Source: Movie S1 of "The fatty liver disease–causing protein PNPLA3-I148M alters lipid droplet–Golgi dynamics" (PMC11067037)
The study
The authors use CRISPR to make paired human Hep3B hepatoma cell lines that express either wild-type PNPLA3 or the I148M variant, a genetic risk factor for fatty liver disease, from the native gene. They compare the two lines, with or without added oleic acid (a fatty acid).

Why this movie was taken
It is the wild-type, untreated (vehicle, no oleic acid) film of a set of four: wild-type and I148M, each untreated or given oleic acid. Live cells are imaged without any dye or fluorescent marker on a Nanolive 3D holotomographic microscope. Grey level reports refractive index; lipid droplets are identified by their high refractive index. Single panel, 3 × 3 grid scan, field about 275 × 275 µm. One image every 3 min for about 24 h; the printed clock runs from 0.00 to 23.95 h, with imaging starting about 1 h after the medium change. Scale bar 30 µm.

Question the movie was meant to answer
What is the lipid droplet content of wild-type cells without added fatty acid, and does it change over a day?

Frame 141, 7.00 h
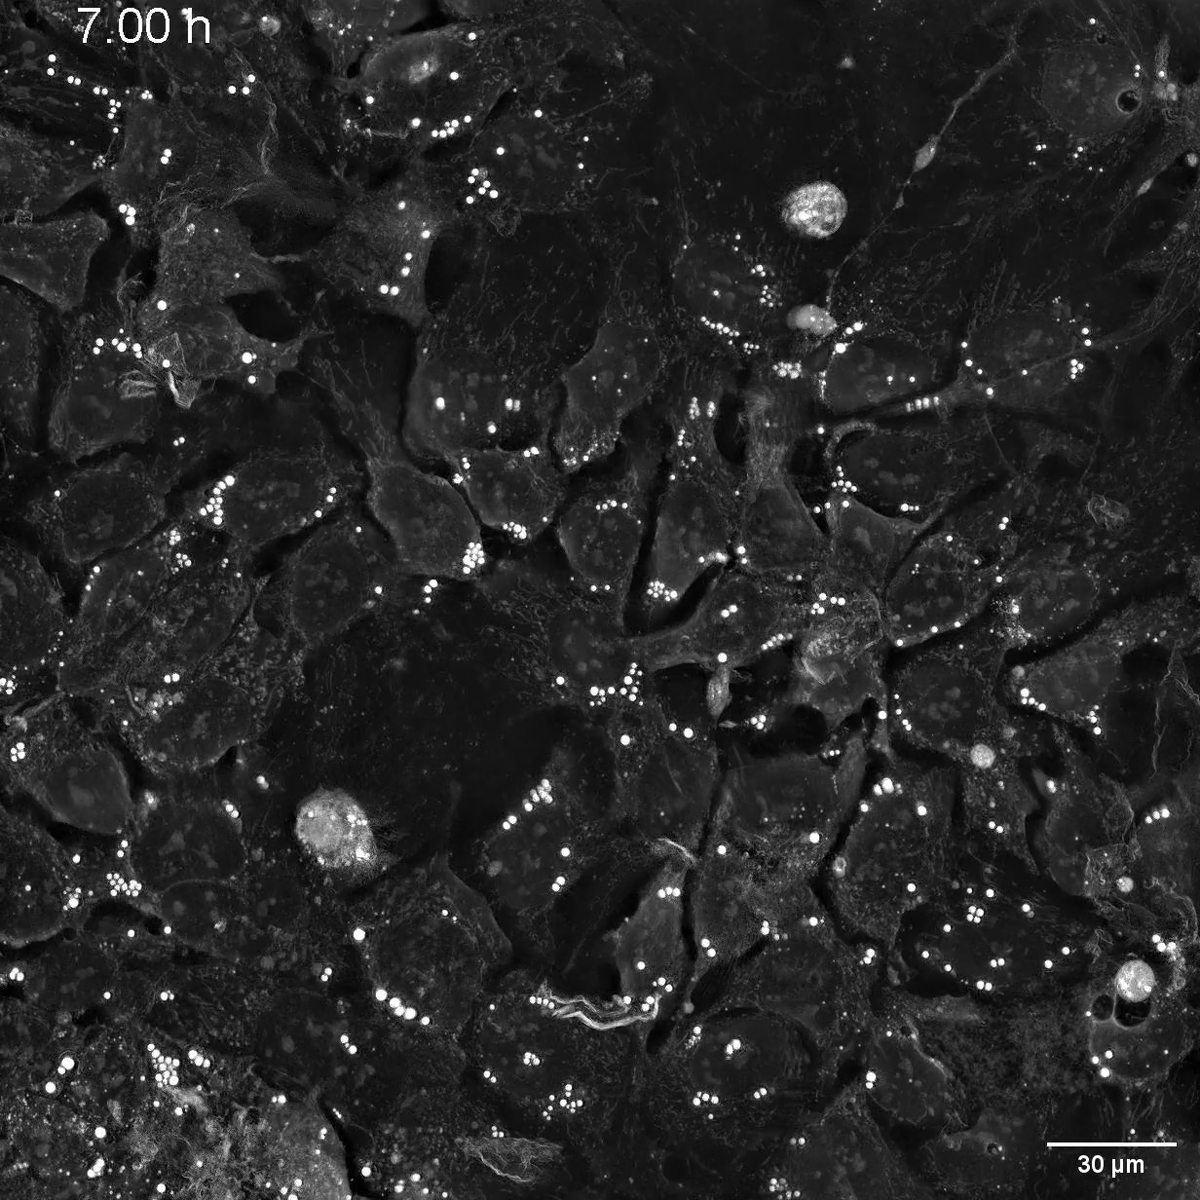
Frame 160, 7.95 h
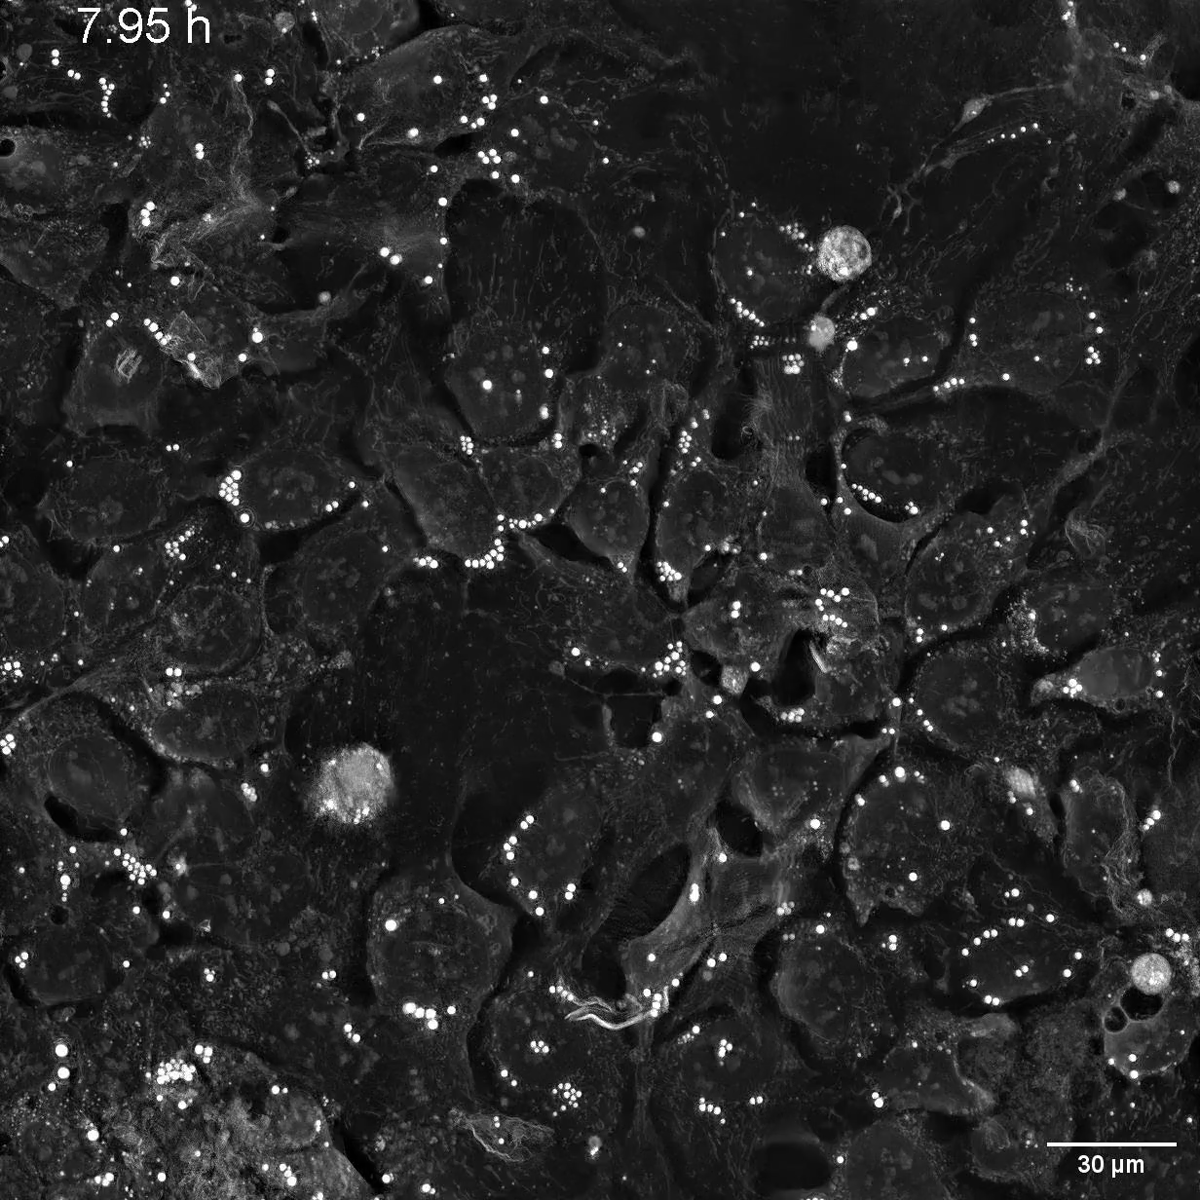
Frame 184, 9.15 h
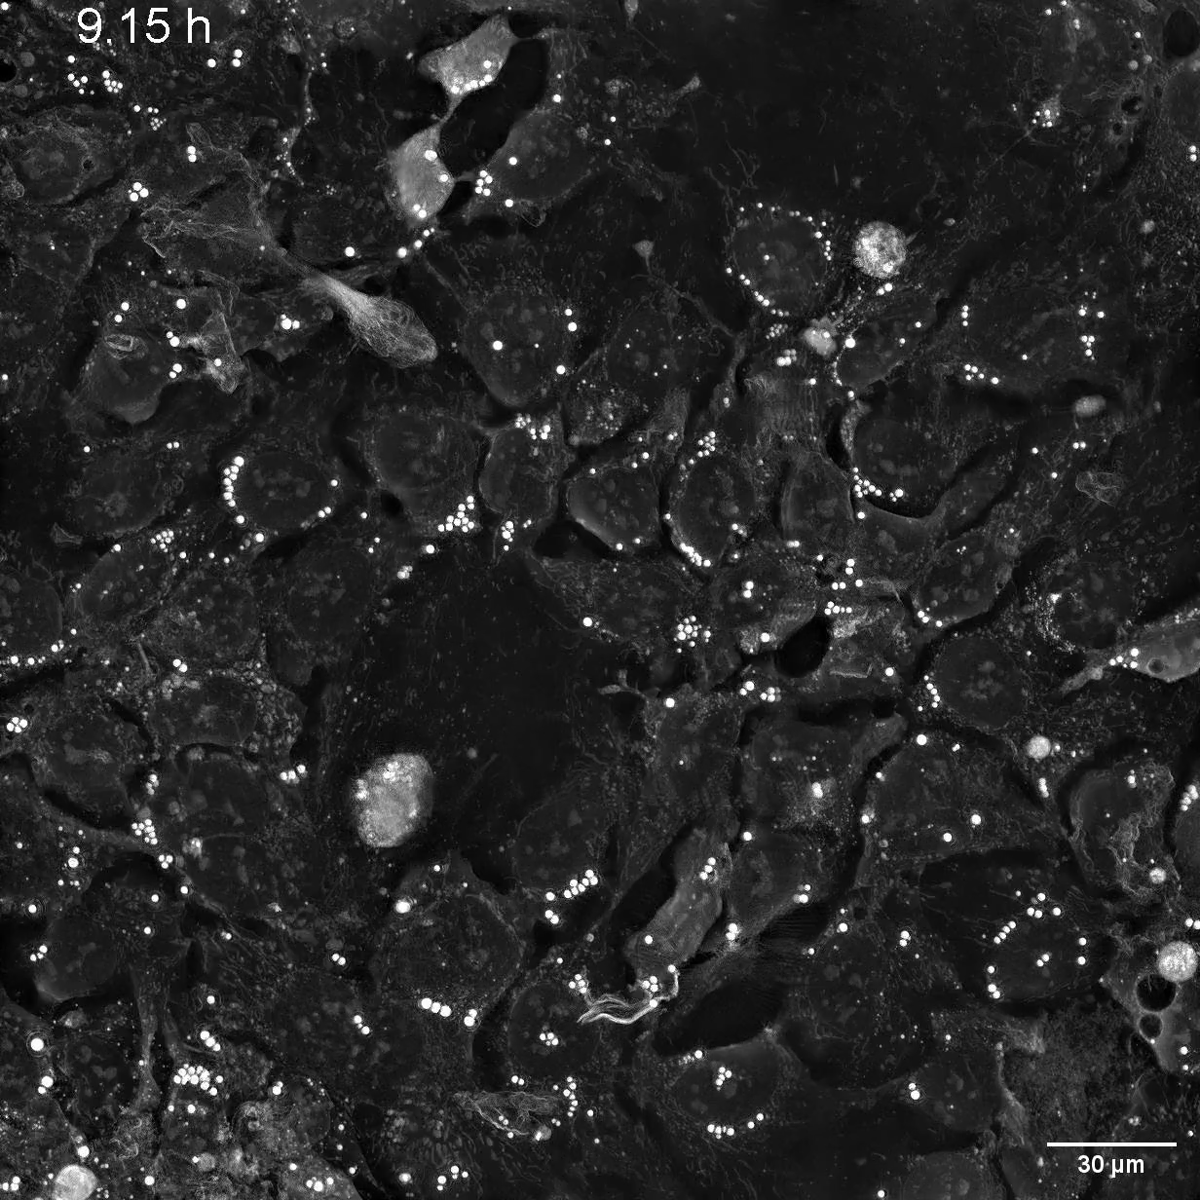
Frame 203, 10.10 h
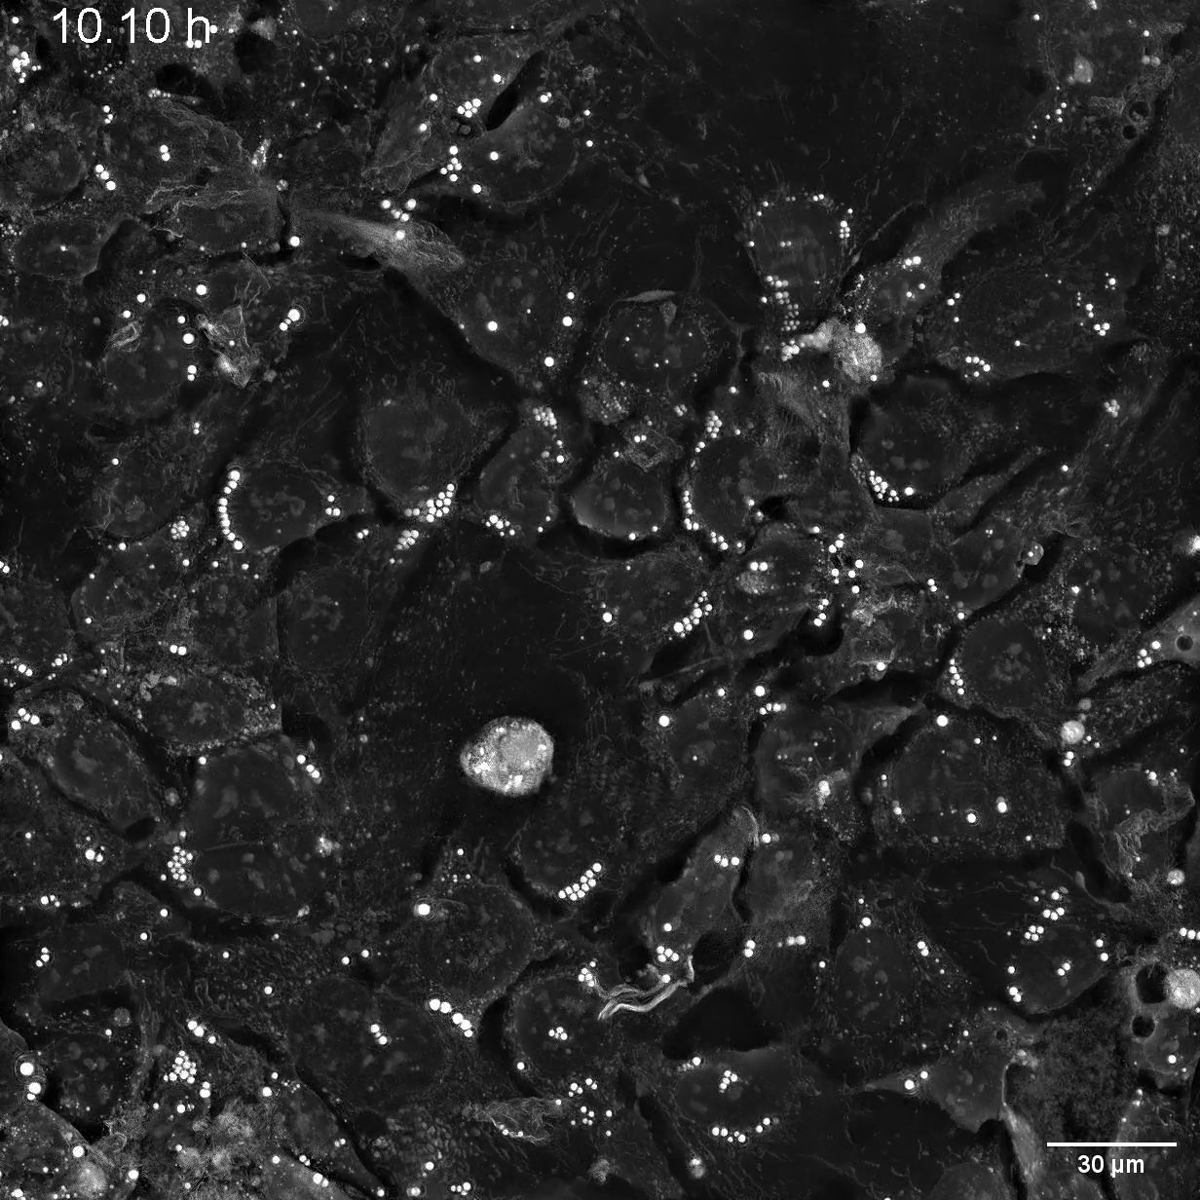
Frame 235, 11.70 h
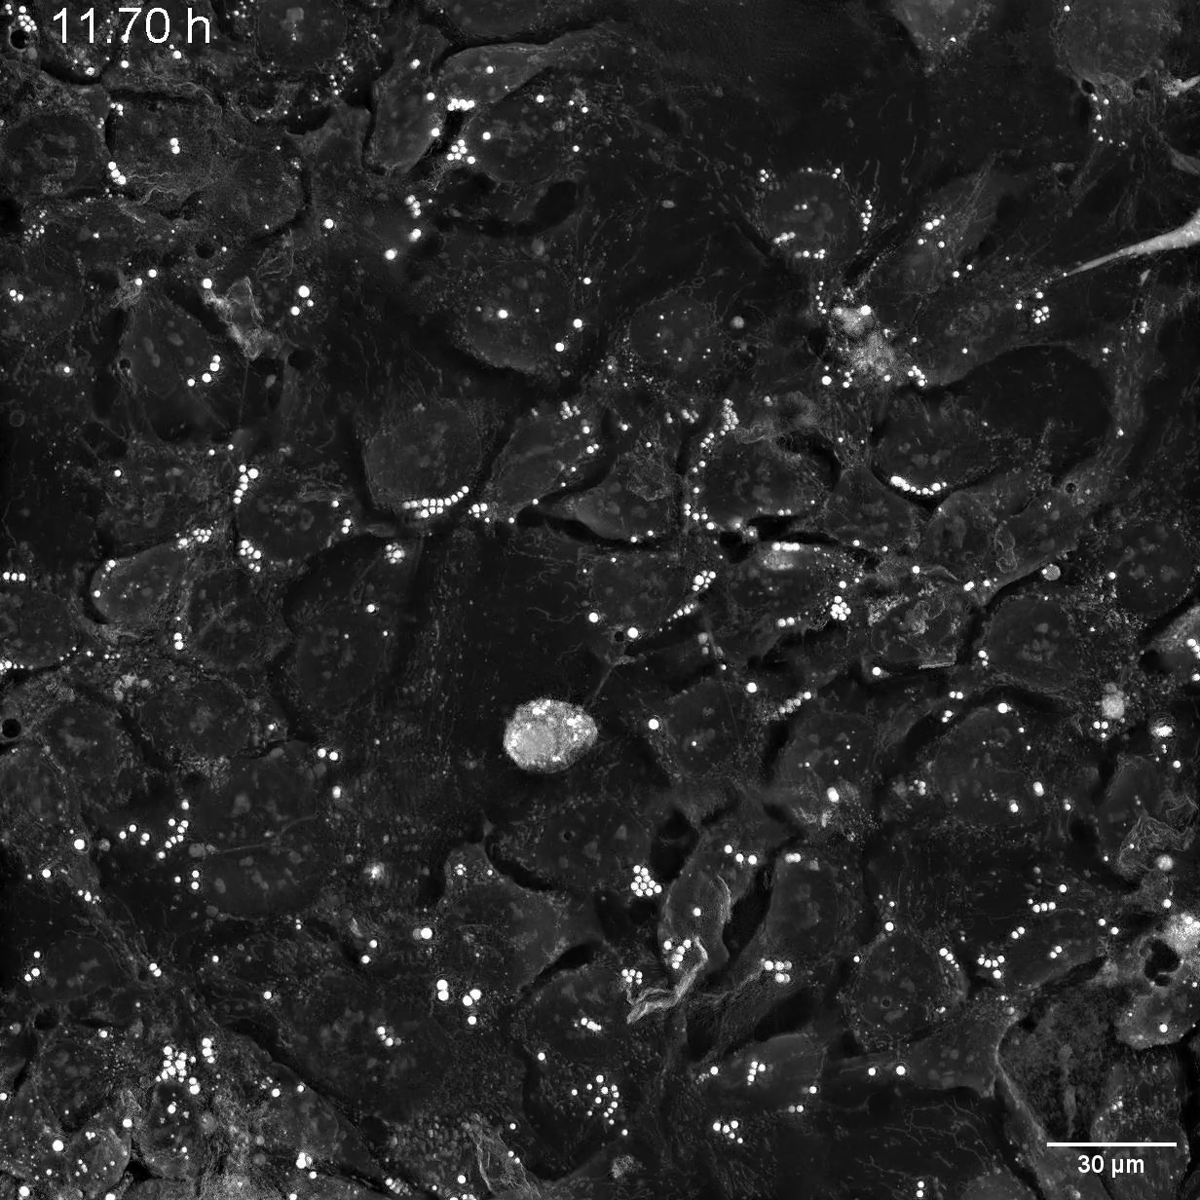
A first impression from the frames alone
A few lipid droplets stay over the centre of what looks like the nucleus for about 17 h: candidate nuclear or nucleus-indenting droplets. Seen: a small group of bright droplets (about four near 6.8 h, two to three late) sits in the middle of the same rounded, smooth disc in nearly every sampled frame, while droplets at the edge of the disc form arcs, split and move. Most droplets elsewhere avoid the nuclear area and line its edge, and other clusters repack within an hour, so a central group that stays put is unusual. Established: nuclear lipid droplets have been described in hepatoma cells, so the idea is plausible. Inference: these droplets could lie inside the nucleus, in a nuclear invagination, or simply on top of it; a droplet-filled cell centre with the nucleus elsewhere is also possible. If nuclear, they would be a separate fat pool that exchanges little with the cytoplasm.

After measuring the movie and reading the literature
Some fat droplets keep their place over nuclei
In two cells of this film a small group of fat droplets stays over the middle of the nucleus for the whole day and travels with it while droplets around the edge reshuffle; the film cannot show whether they sit inside the nucleus, in a pocket of it, or pressed against its surface.

What cannot be decided comes first: the film does not give depth, so nothing here shows whether the droplets are inside the nucleus, and no marker or 3D stack was available.

What is seen is firm for two cells of this film. In each, a small group of lipid droplets lies over the middle of a nucleus, recognised by its outline and nucleoli, from the first frame to the last, about 24 h. The first reader described one of them for 17 h.

Is the group merely lying there, or does it go with the nucleus? I masked the droplets, registered the nuclei on their remaining texture, and asked whether droplets were at the same nuclear site half an hour later. In the two cells 83% and 90% of central droplets were, against 50% and 45% at the rim and about 10% for central droplets by chance. The gap narrows with a looser tolerance but remains. The group moved about 0.65 um relative to the nucleoli per half hour while travelling about 2 um. Two further nuclei, one in each I148M film, gave the same direction, so 4 of 4 tested, but all were chosen because they looked persistent.

Several results limit this. The group is not rigid: one opened into about seven droplets and closed again within 1.5 h as its cell stretched. Rotation did not settle the matter: net turns of droplets and nucleoli agree in two stretches of one cell, but not in timing, and disagree later in both cells. Of ten nuclei seeded for tracking, four were kept as persistent, including two in the oleate-treated wild-type film followed for only 6.5 and 7.8 h. I made no blind census and compare no genotypes or treatments.

I favour cytoplasmic droplets held in a dent, fold or pocket of the envelope, at about 55%; this is inference. Truly nuclear droplets, or loose ones pressed against the nucleus, remain possible. The idea of a separate fat pool is not supported: in one oleate-treated cell the central droplets grew as the rim did, though exchange was not measured.

The source paper uses the films for population curves, and its fixed Hep3B images show no central group. Droplets partly enclosed by the nucleus and truly nuclear droplets are known from human liver and hepatoma cells. What is left as new is the length of stay in live cells: a new case of a known kind, modest until depth is tested.

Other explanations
Inside the nucleus proper (nucleoplasm, or lumen of an inner-membrane tube): about 25%. For: stable next to nucleoli and known in hepatoma cells. Against: clustered droplets that separate and regroup under stretch. Untested: envelope marker.
Loose droplets above or below the nucleus, slowed by being pressed between nucleus and cell cortex: about 17%. For: the rearrangements, the inconclusive rotation test, and the lack of a resolved pocket. Against: place kept better than at the rim. But no unselected droplets over nuclei were measured, so selection may enlarge that gap.
Disc is a cell body with the nucleus elsewhere: about 1%; nucleoli and outline argue against.
Optical, stitching or tracking artefact: about 2%; masking, jitter and shifted-map controls argue against.
Separate fat pool with little exchange: not supported, and untested as exchange. In the S4 cell central area rose from 21 px (bin from frame 105) to 92 (345) and 70 (425), while the rim rose from 852 to 2627 and 2054; saturated display, a third droplet joined.

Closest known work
Nearest: PMC3849021 (opened at passages): serial EM of human liver; of 466 droplet-bearing hepatocytes, 60 (13%) had a nucleus deformed by or partly surrounding a cytoplasmic droplet and 4 (0.9%) a truly nuclear one. Same two alternatives; fixed tissue, no time. What is left as new: how long a droplet group keeps its place over a live nucleus.
PMC6349838 (opened at passages): nuclear droplets in Huh7 and other hepatoma cells, live imaging with an envelope marker. Same kind of cell; location proven there; Hep3B and day-long position not in the passages read.
PMC10133345 (opened at passages): human biopsies, nucleoplasmic droplets against cytoplasmic droplets in nuclear invaginations; fixed.
PMC6922317 (opened at passages): holotomography of mouse ES cells; nucleus, nucleoli and droplets rotate together before mitosis. Same method and joint motion; not a long-lived central group.
PMC10120019 (opened at passages): oleate-induced droplets indent hepatocyte nuclei. Same mechanical idea.
PMC8846306, PMC7266991: search openings only.

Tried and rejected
Depth from the film: hints only. Averaged nucleus-aligned frames: no pocket resolved. Rotation coupling: net agreement in two stretches of A, disagreement in timing and in A 361-471 and B 301-471, so withdrawn as evidence. My first version claimed turning with the nucleus and 15-24 h in all conditions; S3 cells were followed only 6.5 and 7.8 h. B registration near frames 265-410 is often poor (r 0.34-0.6). Six of 10 seeded nuclei in a check were not kept as persistent. A's central area against the population curve: not interpreted. Not done: blind census, unselected over-nucleus control, check of what happens to the S3 group after its nucleus is lost from view.

